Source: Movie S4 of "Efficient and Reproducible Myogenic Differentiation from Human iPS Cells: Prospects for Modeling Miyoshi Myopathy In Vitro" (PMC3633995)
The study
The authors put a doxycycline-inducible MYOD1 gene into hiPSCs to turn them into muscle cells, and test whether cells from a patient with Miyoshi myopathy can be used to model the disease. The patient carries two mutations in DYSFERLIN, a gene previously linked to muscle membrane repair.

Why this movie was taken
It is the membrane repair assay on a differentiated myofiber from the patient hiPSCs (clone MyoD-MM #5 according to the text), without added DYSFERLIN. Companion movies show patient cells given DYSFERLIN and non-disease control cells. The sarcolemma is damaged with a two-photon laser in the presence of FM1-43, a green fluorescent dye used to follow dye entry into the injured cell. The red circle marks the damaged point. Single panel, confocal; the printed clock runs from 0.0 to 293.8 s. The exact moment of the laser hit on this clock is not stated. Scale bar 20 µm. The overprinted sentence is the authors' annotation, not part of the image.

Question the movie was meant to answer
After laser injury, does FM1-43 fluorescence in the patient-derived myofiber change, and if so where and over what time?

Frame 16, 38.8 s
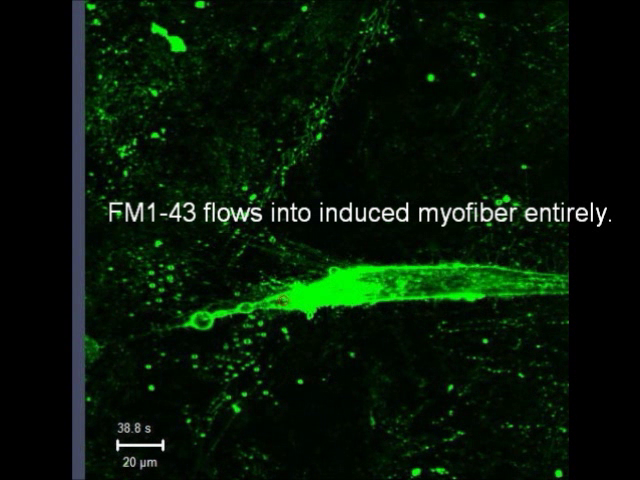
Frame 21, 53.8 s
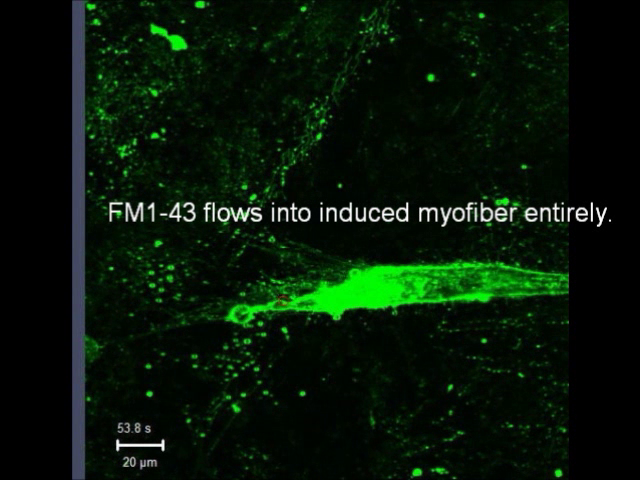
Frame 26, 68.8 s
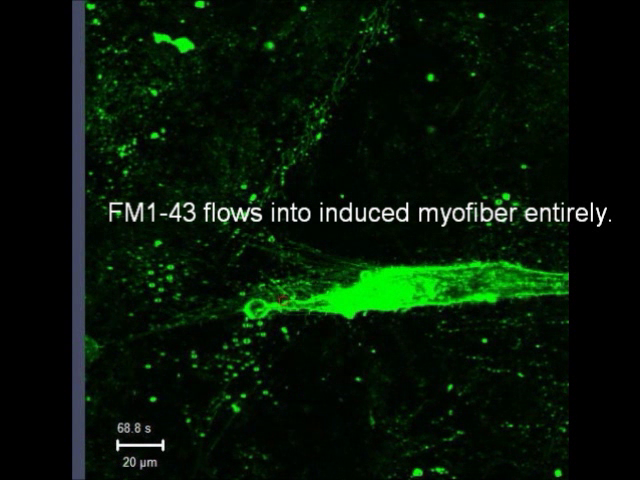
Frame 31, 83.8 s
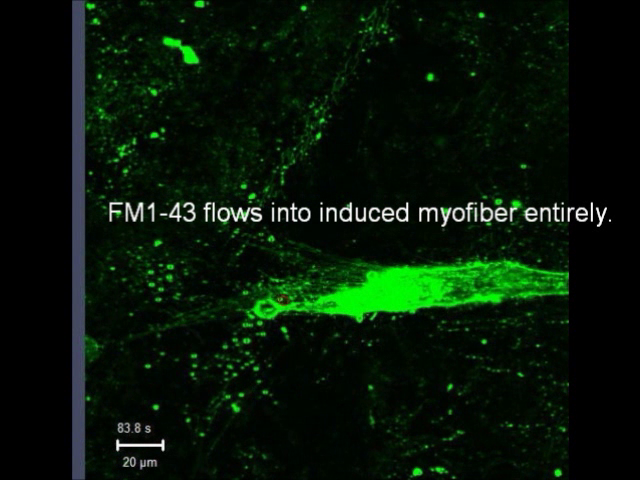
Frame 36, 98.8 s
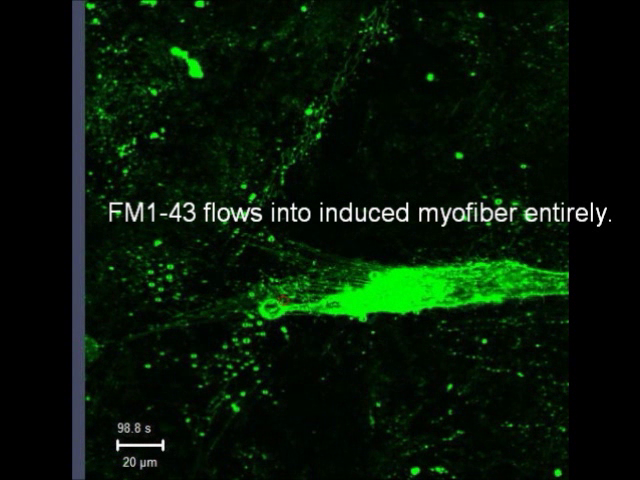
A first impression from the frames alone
FM1-43 filling becomes non-monotonic: the far shoulder turns dense while a patchy, dimmer belt persists nearer the wound. Seen: the front of the dense zone is almost stationary after about 114-144 s, but the fiber beyond keeps brightening. By 249-294 s the far shoulder is nearly as dense as the wound zone, with a belt of dim gaps between them. Established: FM1-43 binds membranes and is slowed by binding, so simple spread from one wound into uniform membrane should give a profile that falls steadily with distance. Inference: either the belt is membrane-poor (nuclei, packed myofibrils), or dye bypasses it along connected sarcoplasmic reticulum or the cell surface, or there is a second leak near the far shoulder, perhaps from strain during recoil. The last would mean that late filling does not measure repair of the laser wound alone. Thickness differences and detector saturation are simpler contributors.

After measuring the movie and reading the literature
Dim belt only partly predates the dye
In the one injured patient muscle cell filmed, dye ends up brighter far from the wound than in a patchy belt nearer it; part of that belt was already dim before the dye spread and was carried there by recoil, but part simply filled late, and the movie cannot show whether dye also entered elsewhere.

The tests a second leak needs (a late second dye, a z-stack, unclipped data, another untreated fiber) cannot be run here. This is one patient fiber.

The reader saw correctly. The saturated zone stalls at about 114-144 s while the far cytoplasm keeps brightening, and at 294 s a patchy belt lies between the wound zone and a clipped shoulder.

The fiber recoils strongly between about 24 and 100 s, so fixed positions mix movement with filling. Following the material, two dim patches present in the first image were carried 21-27 um into the belt and tracked back to their start. They were darker than 98% of random interior points at 8.8 s. Of 20 belt tracks that ended dark, 13 were already below the median. The shoulder was also brighter than most of the belt before dye arrived. So unequal starting structure explains part of the pattern.

It does not explain all of it. The dimmest stretch started near average and gained least, 81 counts, against at least 110 in the shoulder beyond it. A pixel map of start against end brightness found no match, and one of the two original patches no longer contrasts with its surround at the end. My first reading, that the belt simply predates the wound, was too strong.

The upper strip offers a route around the belt. There, half-rise comes in order of distance, from 84 s to 129 s, and the gain has no belt, whereas the mid-depth belt reaches half only at about 234 s, long after the shoulder. The simplest account is entry at the wound, spread along the upper strip, and slow filling of membrane-poor or out-of-plane material at mid depth. What that material is remains untested; nuclei are only a candidate.

Two measurements keep other entry possible: a 19-28 count peak persists at the shoulder, and gain after 114 s is about equal across the visible far region. Against a focal leak, no early isolated focus appears in the upper rows and difference maps are diffuse. Broad late entry is a further possibility, suggested by hemichannel dye uptake in dysferlin-mutant myotubes.

Neither of the two companion fibers shows late shoulder filling: the rescued one has an early, stable second spot and the control stays focal. The paper shows 0 and 20 s and a mean at the damage site. Staining of intracellular compartments by incoming FM1-43 in dysferlin-deficient myotubes was already described. What is left is a detail of one fiber, of modest interest.

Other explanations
(a) Second leak near the far shoulder, about 12%. For: persistent 19-28 count peak; shoulder gain exceeds the belt's even after baseline subtraction (110-113 clipped against 81) and comes about 100 s earlier in mid rows; late gain does not fall with distance. Against: the shoulder was brighter before entry (122-131 at 8.8 s); upper rows fill in distance order with no early isolated focus; gain-difference maps are diffuse.
(b) Broad late entry over the fiber surface, about 10%. For: flat late gain; dysferlin-mutant myotubes take up ethidium through hemichannels (PMC4896263). Against: untested for FM1-43 or after wounding here; spread into partly filled, clipped material could also look flat.
(c) Thickness, compression or rotation out of plane, about 10% as main cause, likely contributor. For: the shoulder widened from 29 to 39 px (starts at 485) and mark spacing shrank to about 0.6. Against: the rise after 114 s occurs with static shape.
(d) Clipping or tracking error alone, about 3%. Clipping hides shoulder height, but the belt is unclipped; 46 of 54 tracks in the belt-shoulder region close within 5 px.

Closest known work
PMC3274833 (opened, passages) is nearest: dysferlin-deficient human myotubes, laser wound, FM1-43 followed to 280 s, incoming dye stains intracellular membrane compartments, no resealing. Same assay and outcome. Left as new: only the profile along one recoiling fiber.
PMC4639325 (opened, passages): continuous FM1-43 entry in patient fibroblasts; measured at the wound.
PMC7432481 (opened, passages): FM1-43 brightens on binding internal membrane; FSHD cells.
PMC4896263 (opened, passages): hemichannel ethidium uptake without a wound.
PMC3362551 (opened, passages): laser-wounding outcome does not predict protection from other injury.
PMC11336985 (opened, passages): hiPSC LGMD2B tissue; searching FM1-43 and laser found no such wound assay.

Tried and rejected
Claim that the belt wholly predates the wound: rejected as too strong. Correlation of starting and final band brightness over the whole far region: -0.33, -0.02, -0.08. Pixel map of start against end: rho -0.08 to -0.14, ranked 4-8 of 31 shifts, end-dark pixels started brighter (133) than end-bright ones (104). Earlier band gains falling at -0.88 and -0.86 included the whole far end and some weak tracks; the stricter tracks give weaker falls. One backward pit track ended on the other patch; closure-tested tracks replaced it. First S5/S6 lines missed the fibers and were replaced. One summary for the lowest row ended in an error.

